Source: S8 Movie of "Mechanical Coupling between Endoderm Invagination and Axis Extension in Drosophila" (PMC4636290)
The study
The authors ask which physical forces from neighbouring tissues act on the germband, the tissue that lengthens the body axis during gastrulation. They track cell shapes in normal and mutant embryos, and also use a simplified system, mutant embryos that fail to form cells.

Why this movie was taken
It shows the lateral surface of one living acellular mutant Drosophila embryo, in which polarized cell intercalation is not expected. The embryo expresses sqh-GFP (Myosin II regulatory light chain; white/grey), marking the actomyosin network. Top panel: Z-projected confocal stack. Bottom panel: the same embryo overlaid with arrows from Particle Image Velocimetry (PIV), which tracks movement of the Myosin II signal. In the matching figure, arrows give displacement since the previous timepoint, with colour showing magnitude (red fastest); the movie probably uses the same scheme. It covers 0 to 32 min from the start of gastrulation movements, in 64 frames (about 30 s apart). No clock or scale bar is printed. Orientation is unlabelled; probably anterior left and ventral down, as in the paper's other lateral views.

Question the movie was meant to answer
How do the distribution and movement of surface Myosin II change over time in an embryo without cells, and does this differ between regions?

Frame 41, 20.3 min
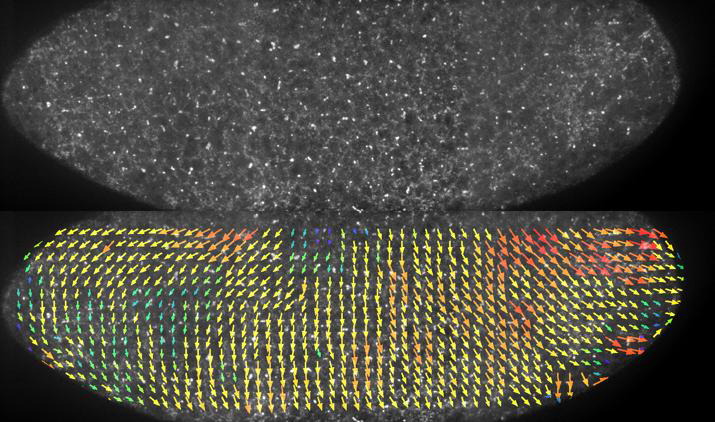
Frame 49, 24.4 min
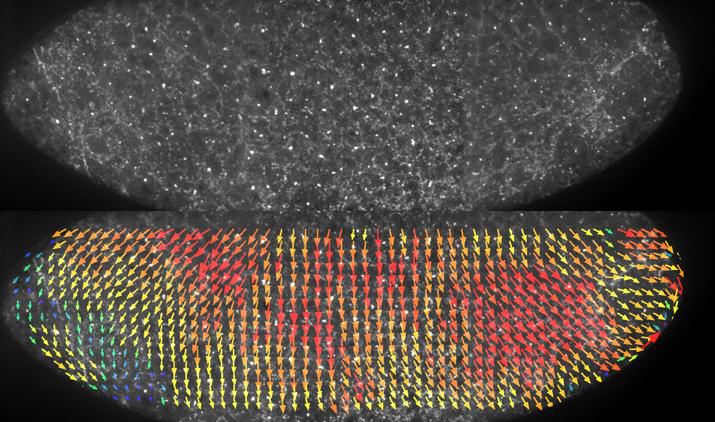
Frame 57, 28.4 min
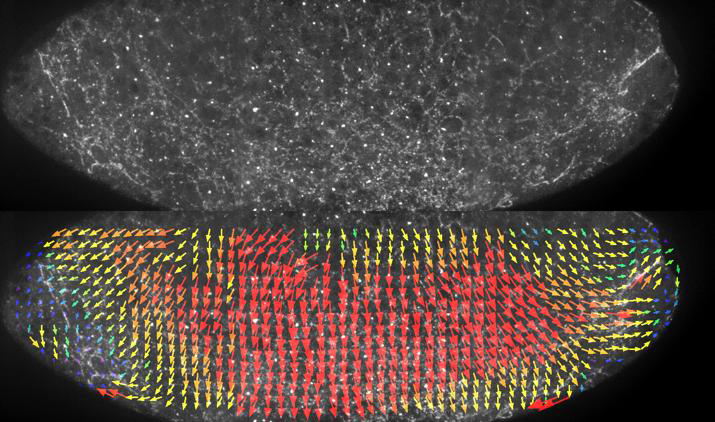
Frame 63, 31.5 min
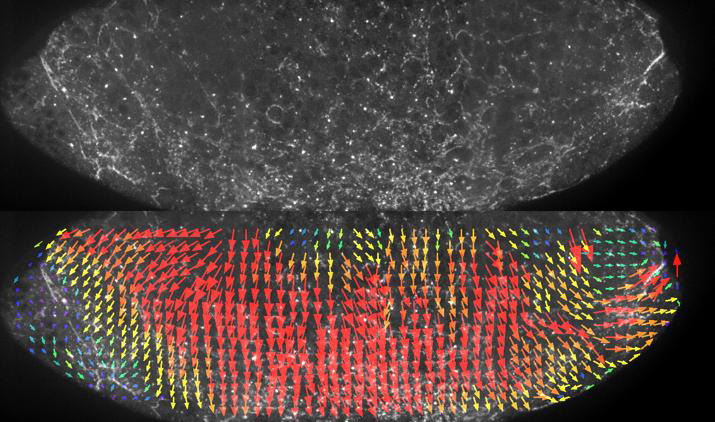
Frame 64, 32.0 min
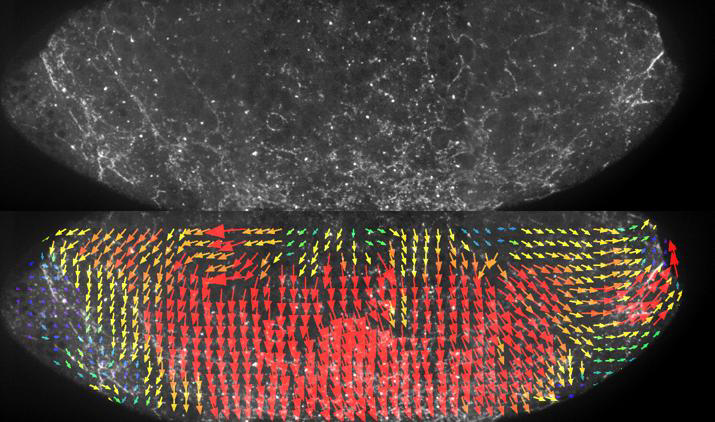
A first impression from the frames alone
The posterior cortex condenses into a Myosin II line with an outline notch, as if a fold forms without cells. Seen: a posterior mesh collapses into a bright oblique line from about 26.4 min. A notch sits at its dorsal end, trunk cortex flows into it, cortex on the pole side is mostly slow, and the line later shortens and lies nearer the pole edge. Known: midgut invagination is usually explained by apical constriction of cells. Inference: patterned contractility of a continuous cortex may be enough to start buckling or furrowing at roughly the right place. Passive heaping of cortex against a stalled pole is the main alternative.

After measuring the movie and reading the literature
Cell-free fly embryo begins denting at its tail
In one fly embryo that never forms cells, the contractile network at the tail end gathers into a bright line while the nearby outline retreats by about 4 µm, as the source paper already describes, but what causes the dent is untested and a similar line and a dim dent also appear at the head end.

Two decisive tests could not be run: this projected movie gives no depth, and no acellular embryo lacking posterior Fog or terminal patterning was found. The cause of the dent is therefore untested here.

What is seen, in one embryo: cortex begins flowing towards the tail at about 11-12 min. From about 24 min a speckled Myosin II mesh condenses into an oblique line that reaches about 43 µm at 28 min, then shortens and shifts towards the pole; the trunk shows no comparable line. Meanwhile three of four sites on the dorsal posterior outline retreat by about 3-4.5 µm at both thresholds, while the outline just ventral stays still.

Several measurements limit the original wording. The concave notch is clear by eye around 26-27 min, but contour-based concavity exceeds its earlier range at only one of three thresholds, and falls when the line is longest. A shallow hollow was present at the start, perhaps from pole cells, and part of the retreat precedes the line. The pole-side cortex is slow only at about 24-30 min.

The anterior end is the most important contrary evidence. A line of 36-44 px forms there too, and at two thresholds the anterior outline becomes more concave in 11-12 of 16 late frames; at the lowest threshold the edge barely moves. I had first called the dent posterior-specific; the matched test does not support that. Either flow meeting a slow cap helps to make such structures, or the anterior is contractile too.

The start of endoderm-like invagination remains the best reading because of evidence outside the movie. Fig 6C shows a Myosin-lined pit in one fixed acellular embryo, and Fig 6B shows a notch in a second live one. S6 Fig shows mainly a flattened posterior face. The authors report posterior flows in eight of eight embryos and higher posterior tension. These support a contracting, slightly invaginating surface without cells. They do not show that patterned contractility alone suffices.

All of this is the source paper's own account: Fig 6A is cut from this movie, and the text describes a flattened plate, surface constriction and some invagination. The general point, that a surface can furrow without cells, is also published for the ventral side (PMC9187723). What is left is a timing detail and an anterior counterpart in a single embryo, not a new finding.

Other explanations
1. Inflow heaping cortex against a slow cap, 0.25 as main cause of the line and dent. For: pole side slows as the line forms; posterior convergence concentrates in frames 50-64; the anterior cap, where invagination was not shown, has a 36-44 px line, and contour concavity above its earlier maximum in 11-12 of 16 late frames at two thresholds and 4 of 16 at the lowest. Against: the anterior edge retreats only 0.5-1.7 px at the low threshold (2.5-9.7 at the higher), whereas the posterior retreats at both; the posterior cap moved fast for about 7 min beforehand. The anterior could also be actively contractile, so this does not decide.
2. Pole cells or manual background removal making the notch, 0.1. For: early concavity, and masking stated in Methods. Against: dim haze outside the edge persists, and the edge retreats at both thresholds.
3. Drift, rolling or projection effects, 0.05. For: the anterior tip touches the image border, so it is a poor drift control. Against: posterior row 90 is stable.

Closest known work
Nearest: PMC4636290 (source; passages and figures opened): same movie, same line, same explanation. Left over: timing of line against outline, and the anterior counterpart.
PMC9187723 (passages opened): slam-dunk acellular embryos form a ventral furrow; a contractile-surface model suffices for furrowing but not internalisation. Same principle, different region.
PMC5386319 (passages opened): surface-flow model without explicit cells; does not simulate deformation normal to the surface.
PMC7054018 (passages opened): fog needed for posterior midgut invagination in cellular embryos.
PMC11081494 (passages opened): endoderm pull in cellular embryos.
Source refs 45 and 46, acellular forerunners, known only as cited; not opened.

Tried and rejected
My first draft claimed that the dent was posterior-specific. A matched test at both ends went against this, so I withdrew it. A check returned no usable anterior contour because the embryo touches the image border; fixed in a check. Convex-hull deficit: comparable early and late, uninformative. Advection estimate: about 2.9-fold posterior compaction, but mean brightness rises far less; inconclusive because material may turn over or leave the surface. S3 is wild-type and S7 shows no posterior, so neither is a control.

